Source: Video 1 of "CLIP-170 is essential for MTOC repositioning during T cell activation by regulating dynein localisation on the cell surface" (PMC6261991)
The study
The authors use live fluorescence imaging of Jurkat T cells (a human T cell line) on antibody-coated glass to ask what the microtubule plus-end tracking protein CLIP-170, its phosphorylation by the kinase AMPK at Ser-312, and T cell stimulation each do during activation.

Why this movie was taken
To compare CLIP-170 comets and microtubule plus-end behaviour in three conditions. Each cell expresses CLIP-170 tagged with mEGFP at its C-terminus (shown in white); CLIP-170 binds growing microtubule ends and appears as comet-like spots. Left: wild-type CLIP-170, stimulated. Centre: S312A mutant, which cannot be phosphorylated at Ser-312, stimulated. Right: wild-type, unstimulated. Stimulated cells sat on anti-CD3ε/anti-CD28 antibodies, unstimulated cells on control anti-CD45 antibody, for 20 min at 37 °C before imaging. TIRF microscopy shows only the cell surface touching the glass. The printed clock runs from 0 to 29 s, about 1 s per frame. Scale bar 5 µm.

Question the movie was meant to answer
Do the movement and shape of CLIP-170 comets differ with the Ser-312 mutation or with stimulation, and if so, how?

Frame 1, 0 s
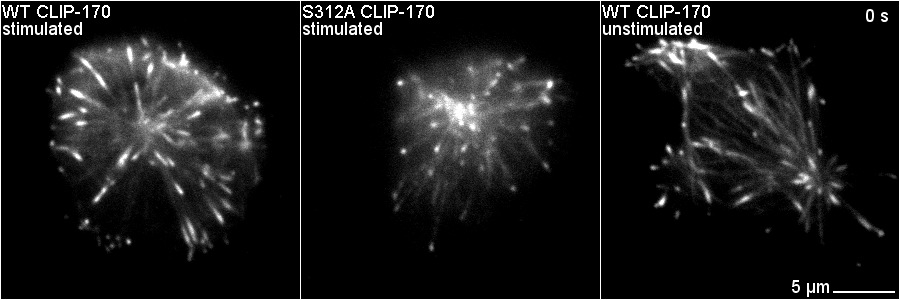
When a T cell meets a stimulating surface, it spreads and moves its centrosome, the hub of its microtubule array, toward the contact, where the array helps direct vesicles and signalling complexes. Microtubule plus ends grow outward from this hub. CLIP-170 is known to bind them through EB1 and tubulin tails, then come off the older lattice behind, so a comet's length reflects growth speed and how long CLIP-170 stays bound. In other cell types, AMPK phosphorylation promotes this release and supports faster growth; S312A tests whether that control matters here.

After 20 min, the stimulated wild-type cell has spread into a round contact, and its elongated CLIP-170 comets point outward from a hub near the middle, as expected if the centrosome has docked there. The stimulated S312A cell is also radial, but CLIP-170 forms small, rounded spots on faint filaments and gathers brightly around the hub, perhaps because its plus ends grow slowly. The unstimulated cell is angular, with its main focus near one corner; it has elongated comets too, and CLIP-170 also marks long stretches of lattice, possibly reflecting high expression. One frame cannot give speeds, and each condition is a single cell.

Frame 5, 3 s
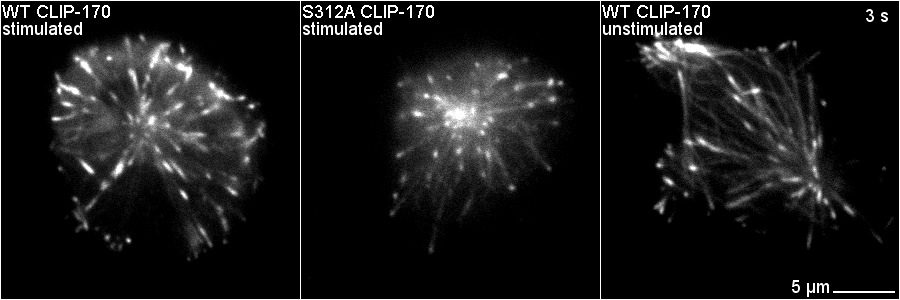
Microtubules in the stimulated wild-type cell are growing steadily outward from the docked hub, while most plus ends in the S312A cell only creep. Wild-type comets keep their elongated shape as they travel, the faster ones covering roughly 1 to 1.7 µm in 3 s (about 0.4 to 0.5 µm/s), and new short comets leave the hub by 2 to 3 s. CLIP-170 is probably loading onto fresh tubulin at the tip and letting go behind it.

Many S312A spots, especially near the cell edge, stay almost in place or edge outward at about 0.1 µm/s on the ends of their faint filaments. This supports the earlier guess that slow growth makes the spots round, since a slow end leaves little new lattice behind it. Paused microtubules, or CLIP-170 that stays bound without turnover, remain possible.

The unstimulated cell also sends comets out from its corner focus, and one plus end runs across the diagonal bundles at about 0.5 µm/s, so fast growth does not depend on the stimulating antibodies and not every end points straight away from the hub.

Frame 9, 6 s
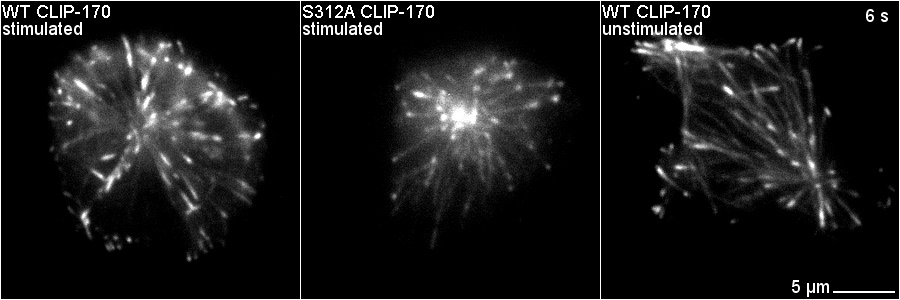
Growth in the stimulated wild-type cell continues without a lull, and not all of it runs outward. One elongated comet crosses between the spokes at 0.3 to 0.4 µm/s and reaches a radial track of comets by 6 s. Its microtubule has probably bent or started away from the hub. Outward comets vary from about 0.25 to 0.65 µm/s, so the earlier 0.4 to 0.5 µm/s was too narrow; contact with other filaments or the cell edge may slow some ends.

The S312A microtubules still lengthen slowly, and some have stopped. The longest filament loses the CLIP-170 spot at its end around 3 to 4 s, holds its length, and then begins to draw back by 6 s. CLIP-170 therefore leaves an end that has stopped growing, even in the mutant, which weighs against permanently locked binding. Nearer the hub, one elongated S312A comet still moves out at about 0.2 µm/s. The hub looks slightly brighter, but it is close to the display limit and could reflect height or focus.

In the unstimulated cell, more plus ends reach the far edge and comets still fan from the corner focus, so its growth also persists.

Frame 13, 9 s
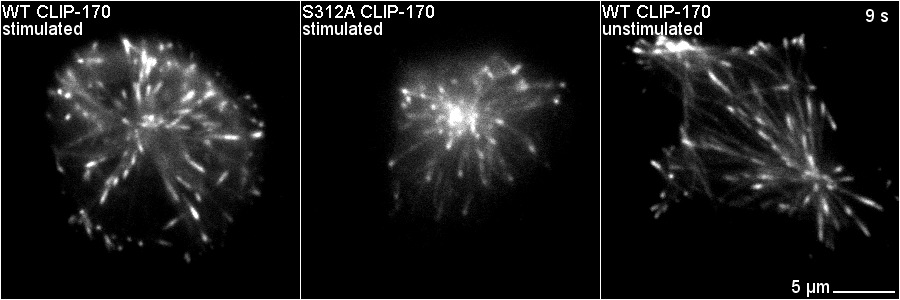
The wild-type CLIP-170 cells keep elongating their microtubules at similar rates with or without stimulation, while in the S312A cell one microtubule shrinks. In the stimulated cell, one outward comet averages about 0.5 µm/s, and another advances at about 0.4 µm/s while its trail roughly doubles in length. CLIP-170 is therefore probably lingering on newly made lattice before release. Several comets share the same spoke, suggesting that bundled microtubules grow together, and new short ones fan out from the hub. The crossing comet dims where it met the radial track; it may have turned along it or paused.

In the unstimulated cell, a long diagonal comet also covers about 0.5 µm/s, so stimulation has no obvious effect on rate in these few tracks.

The S312A filament that lost its end spot now retreats by about 2 µm (roughly 0.75 µm/s), as expected for depolymerization. Its faint lattice signal makes the shrinkage visible and shows that dim ends need not be merely stalled. Most remaining S312A spots creep or stay put, but one near the edge advances about 0.9 µm, so the mutant cell's ends grow slowly rather than not at all.

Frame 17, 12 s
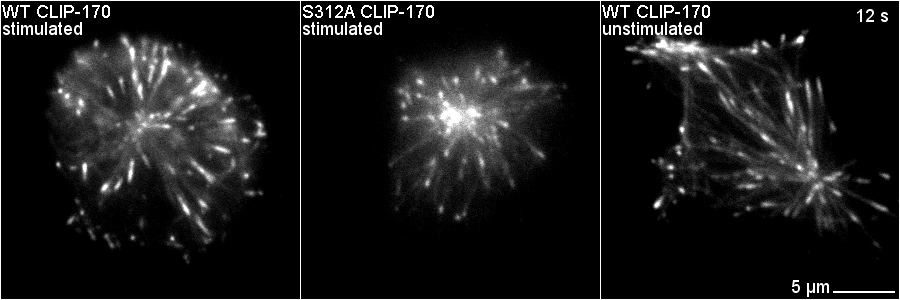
Wild-type plus ends keep growing, but some now seem to stop near the edge of the stimulated cell. On one spoke, the leading comet fades after 9 s while two comets behind it keep moving outward at 0.3 to 0.4 µm/s. That end has probably paused, begun to shrink or left the thin TIRF layer. Because the followers continue, the spoke must hold several microtubules that grow and stop independently. At another edge, a comet barely advances as others close in behind it, as expected if growth meets a barrier there. Elsewhere, elongated comets cover 0.3 to 0.55 µm/s, and a fresh one leaves the hub.

Most S312A ends remain slow, with many rounded spots creeping, but one on an outer filament moves roughly 0.9 µm and reaches about 0.4 µm/s by 12 s. An individual mutant-coated end can therefore approach wild-type speed for a short time. The hub's brightness changes by only a few percent.

In the unstimulated cell, parallel comets advance from the corner hub at about 0.5 µm/s, again within the stimulated range, while several comets at the nearby edge dim, perhaps as growth ends there.

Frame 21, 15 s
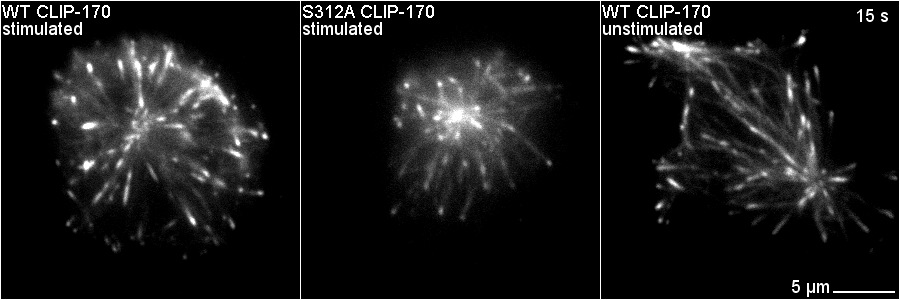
Microtubules in the stimulated wild-type cell show how closely comet shape follows growth. One isolated plus end covers nearly 2 µm (about 0.6 µm/s), and its CLIP-170 trail lengthens from roughly 1.6 to 2.5 µm while dimming. Fast growth probably lays down lattice before CLIP-170 has let go, spreading the protein along it. Its neighbours move at about 0.4 µm/s. On the hub's other flank, a diffuse glow sharpens into a bright outward comet by 14 s, probably as a microtubule angles down into the TIRF layer, so not every newly seen comet was born at the hub.

The typical S312A spot still creeps at about 0.1 µm/s and stays compact. The outer end that sped up by 12 s gains another 1 µm, but slows steadily from about 0.45 to 0.25 µm/s as it nears the edge. The hub dims a little, within its usual fluctuation.

In the unstimulated cell, comets along the diagonal bundle merge into an almost continuous line, through overlapping comets or lattice-bound CLIP-170. An outer spot beyond the corner hub fades by 15 s, so that end has probably stopped growing or left the TIRF layer.

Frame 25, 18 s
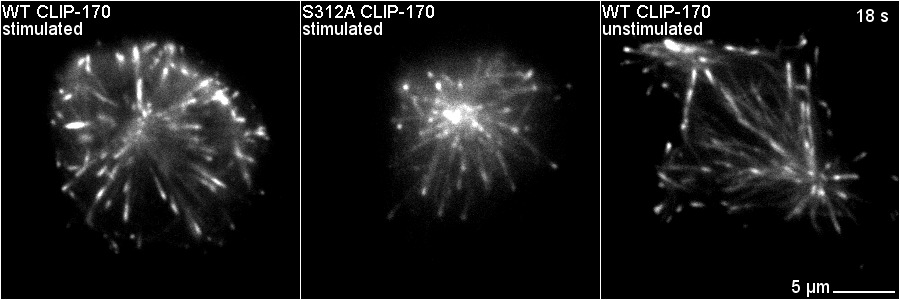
Growing wild-type microtubules in the stimulated cell again show CLIP-170 trailing behind fast plus ends. One end below the hub gains about 1.6 µm in 3 s, and its comet stretches from roughly 1.5 to 2.5 µm, repeating the pattern seen at 15 s. A side-by-side pair advances at about 0.6 µm/s, so these neighbouring microtubules grow in step here. By contrast, a bright end on the opposite side of the hub barely moves until 17 s, then becomes a dimmer, curved streak, probably as its microtubule bends or CLIP-170 leaves a paused tip.

The S312A ends remain slow: two outer ones gain only about 0.5 µm (0.15 to 0.2 µm/s), and most spots stay round.

In the unstimulated cell, comets along the side and diagonal converge on the far corner, the side comet at about 0.5 µm/s. The diagonal line now has a distinct bright leading stretch, which favours overlapping moving comets over purely lattice-bound CLIP-170. Stimulated and unstimulated rates still overlap.

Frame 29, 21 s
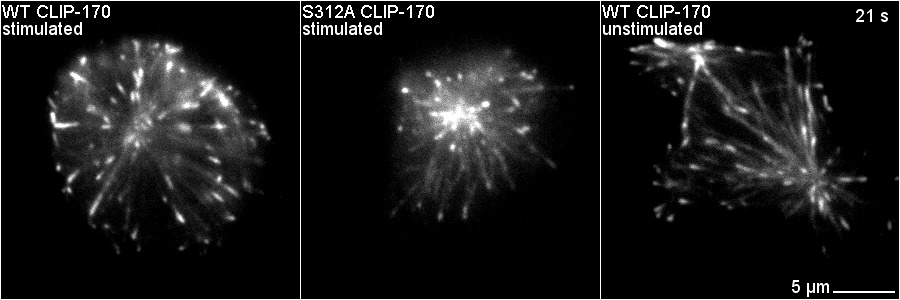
Microtubules in the stimulated wild-type cell keep growing, and single spokes again separate into several ends. The bright comet above the hub advances only about 0.25 to 0.3 µm/s, then forks by 21 s into two tips, with short new comets behind it. These microtubules probably ran side by side in one bundle before diverging. Other outward ends cover about 0.4 to 0.45 µm/s, and one leaves a streak roughly 3 µm long, from slow CLIP-170 release or a follower overlapping its trail. At the cell edge, a thick comet narrows and meets CLIP-170 lying along the margin, as if growing ends are deflected there.

In the S312A cell, the outer end that had grown more than 2 µm since 8 s stops at about 19 s and loses half its CLIP-170 by 21 s, as a growing end would when it pauses. Most other outer spots creep or hold their positions, while rounded spots become brighter around the hub. New ends may be starting there, though height changes could also reveal them.

In the unstimulated cell, the diagonal and side comets reach the far corner by 20 s and CLIP-170 concentrates where they converge, so elongated wild-type comets complete long runs without stimulation.

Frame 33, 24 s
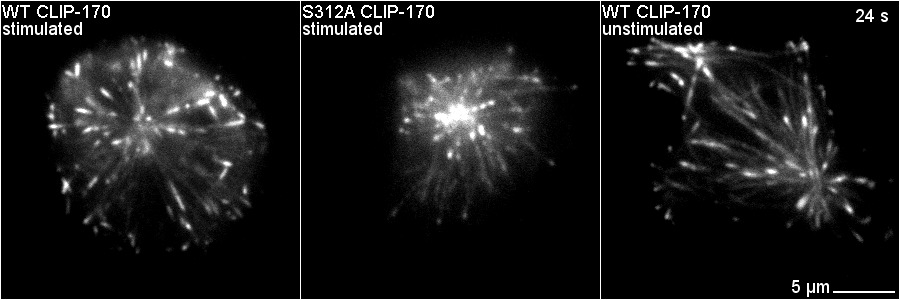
Plus ends in the stimulated wild-type cell keep growing, and some run across the radial array. One end below the hub gains about 2 µm (0.65 µm/s) as its comet stretches from roughly 1.3 to 2.4 µm, the third case of CLIP-170 trailing a fast tip. Another appears between two spokes at 22 s and runs sideways at about 0.4 µm/s to meet the brighter spoke. Nearer the edge, a slow, angled comet and an outward one meet tip to tip by 24 s; these microtubules have probably bent or begun away from the hub. Left of the hub, a leading comet fades while its follower continues at 0.3 µm/s, so ends still stop independently.

The S312A end that stopped draws back about 0.4 µm by 22 s, then regains some CLIP-170 and length by 24 s. Brief shrinkage and rescue therefore still occur with the mutant. Around the bright hub, new rounded spots creep outward at 0.1 to 0.2 µm/s, several in a row along one spoke.

The unstimulated cell keeps sending elongated comets from its corner hub, but one comet beside the diagonal bundle runs back toward the hub at about 0.3 µm/s, probably on a bent microtubule. Its rates still overlap the stimulated range.

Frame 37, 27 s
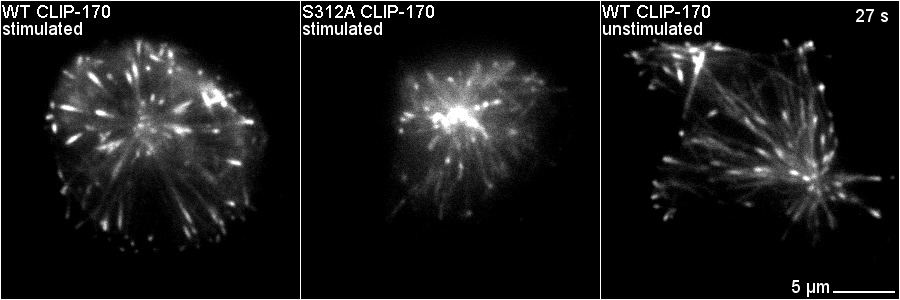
Plus ends in the stimulated wild-type cell slow as they approach the edge while others are still setting out. The fast end below the hub drops from 0.65 to about 0.4 µm/s. Its CLIP-170 trail stays at 2.5 to 3 µm but dims, so the length probably persists from earlier fast growth while CLIP-170 gradually lets go. Ends left of and above the hub advance at 0.4 to 0.5 µm/s, and two short comets appear beside the hub by 27 s. The ends that met near the opposite margin gather into an angular bright cluster, as if growing microtubules bend and cross where the edge blocks them. In other stimulated Jurkat cells, most ends that reach the periphery pause or keep growing and buckle (PMC7817182).

The S312A outer ends barely move, and several dim. Beside the hub, CLIP-170 forms a bright arm made of three rounded spots in a row, creeping outward at 0.15 to 0.2 µm/s. Several slow ends therefore share one spoke, which helps keep CLIP-170 crowded near the hub.

In the unstimulated cell, comets keep leaving the corner hub, the inward-running one continues toward it, and CLIP-170 builds into a bright wedge at the far corner, where more ends converge. Wild-type growth thus continues in both conditions.

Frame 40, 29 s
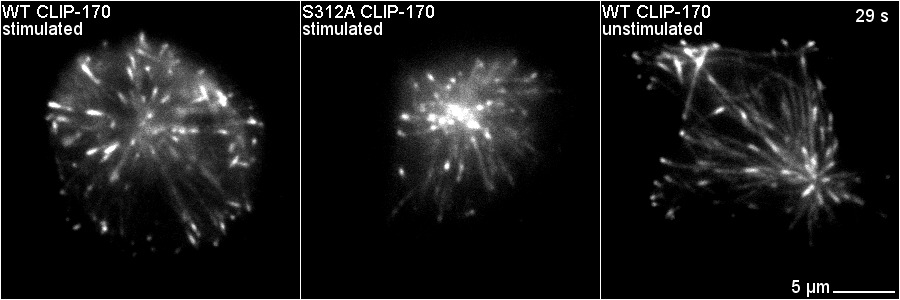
The stimulated wild-type cell still sends plus ends outward, and two show the edge's effect directly. At the upper left, one gains about 0.65 µm and another about 0.75 µm in the first second, then each only about 0.2 µm in the next as they reach the margin, probably because growth meets a barrier. A follower holds about 0.4 µm/s, and short comets fan from the hub.

The core of the S312A hub stays bright, while the spots around it stand apart as rounded ends. Some outer spots brighten but barely move, and one below the hub creeps at about 0.2 µm/s.

In the unstimulated cell, two ends beyond the corner hub fade while comets remain at the hub, so these microtubules probably stopped, shrank or left the TIRF layer.

Over 29 s, plus ends in the S312A cell typically moved out at about 0.1 µm/s, against 0.25 to 0.3 µm/s in both wild-type cells, and their CLIP-170 spots were somewhat shorter. Some mutant ends still made long runs, shrank and regrew, so growth was slowed rather than blocked. This fits Ser-312 phosphorylation promoting plus-end growth, perhaps through CLIP-170 turnover, but one cell per condition cannot establish it.

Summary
Microtubules in these T cells grow from a hub, probably the centrosome, and CLIP-170 loads onto their growing tips and later releases from the lattice behind. In the stimulated wild-type cell, already spread with a central hub at 0 s, elongated comets radiated outward throughout, most often near 0.25 µm/s, with followed ends at roughly 0.25 to 0.65 µm/s. Fast ends drew out longer, dimmer CLIP-170 trails (12 to 15, 15 to 18 and 21 to 24 s), as expected if growth outpaced release. Ends sharing a spoke stopped independently (12 and 24 s), and several slowed at the margin (12 and 27 to 29 s). In the S312A cell, CLIP-170 sat in shorter, mostly rounded spots that typically crept at about 0.1 µm/s. Growth was not abolished: one end gained over 2 µm (8 to 19 s), drew back and partly regrew, while a long filament lost its end spot and shrank at about 0.75 µm/s (6 to 9 s). CLIP-170 remained concentrated around the hub. The unstimulated wild-type cell sent comets from a corner hub, most often near 0.3 µm/s. Many ran along bundles to the far corner (18 to 27 s), though one crossed the array (0 to 9 s) and one ran back toward the hub (21 to 28 s).

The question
In these cells, the mutation mattered more than stimulation. Wild-type CLIP-170 formed elongated, steadily moving comets with or without stimulation, at overlapping speeds, whereas S312A spots typically moved less than half as fast. The speed difference is the firmer one. The shape difference is modest (typical length about 0.6 µm for S312A, 0.7 µm for stimulated and 0.85 µm for unstimulated wild type), and other cells in the study show its limits: another wild-type cell had comets as short as these but fast, and blocking AMPK in a wild-type cell gave slower but longer CLIP-170 streaks. The shapes are visible at 0, 15 and 29 s; the motion shows in the successive frames of 0 to 3, 6 to 9 and 15 to 18 s. The movie answers partly, because each condition is one cell and a modest stimulation effect could be missed. The result fits Ser-312 phosphorylation supporting growth without requiring stimulation, but the movie measures neither phosphorylation nor CLIP-170 turnover.

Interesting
First, the S312A cell keeps many CLIP-170 spots near its hub, some in a row on one spoke (24 to 28 s) and creeping out at 0.1 to 0.2 µm/s. Slow growth soon after nucleation could crowd them there, or CLIP-170 may also mark non-growing microtubules. Confidence is moderate for the accumulation, low for its cause, since hub height affects TIRF brightness. Imaging EB1 and tubulin together with S312A, plus CLIP-170 photobleaching, would separate these.

Second, wild-type ends slow at the stimulated cell's margin, and some meet or form angular clusters there (21 to 27 s). In other stimulated Jurkat cells, most ends reaching the periphery pause or buckle (PMC7817182). Peripheral actin may block or deflect them, or cortical proteins may capture them. Confidence is moderate for the slowing, low for the mechanism. Co-imaging actin and dynein, then perturbing each, would test this.

Third, the unstimulated cell's hub sits at one corner and many comets converge on the opposite one. Bundles may follow cell shape, or the far corner may anchor ends. Confidence is low from one cell; micropatterned cells with labelled centrosomes and tubulin would test it.

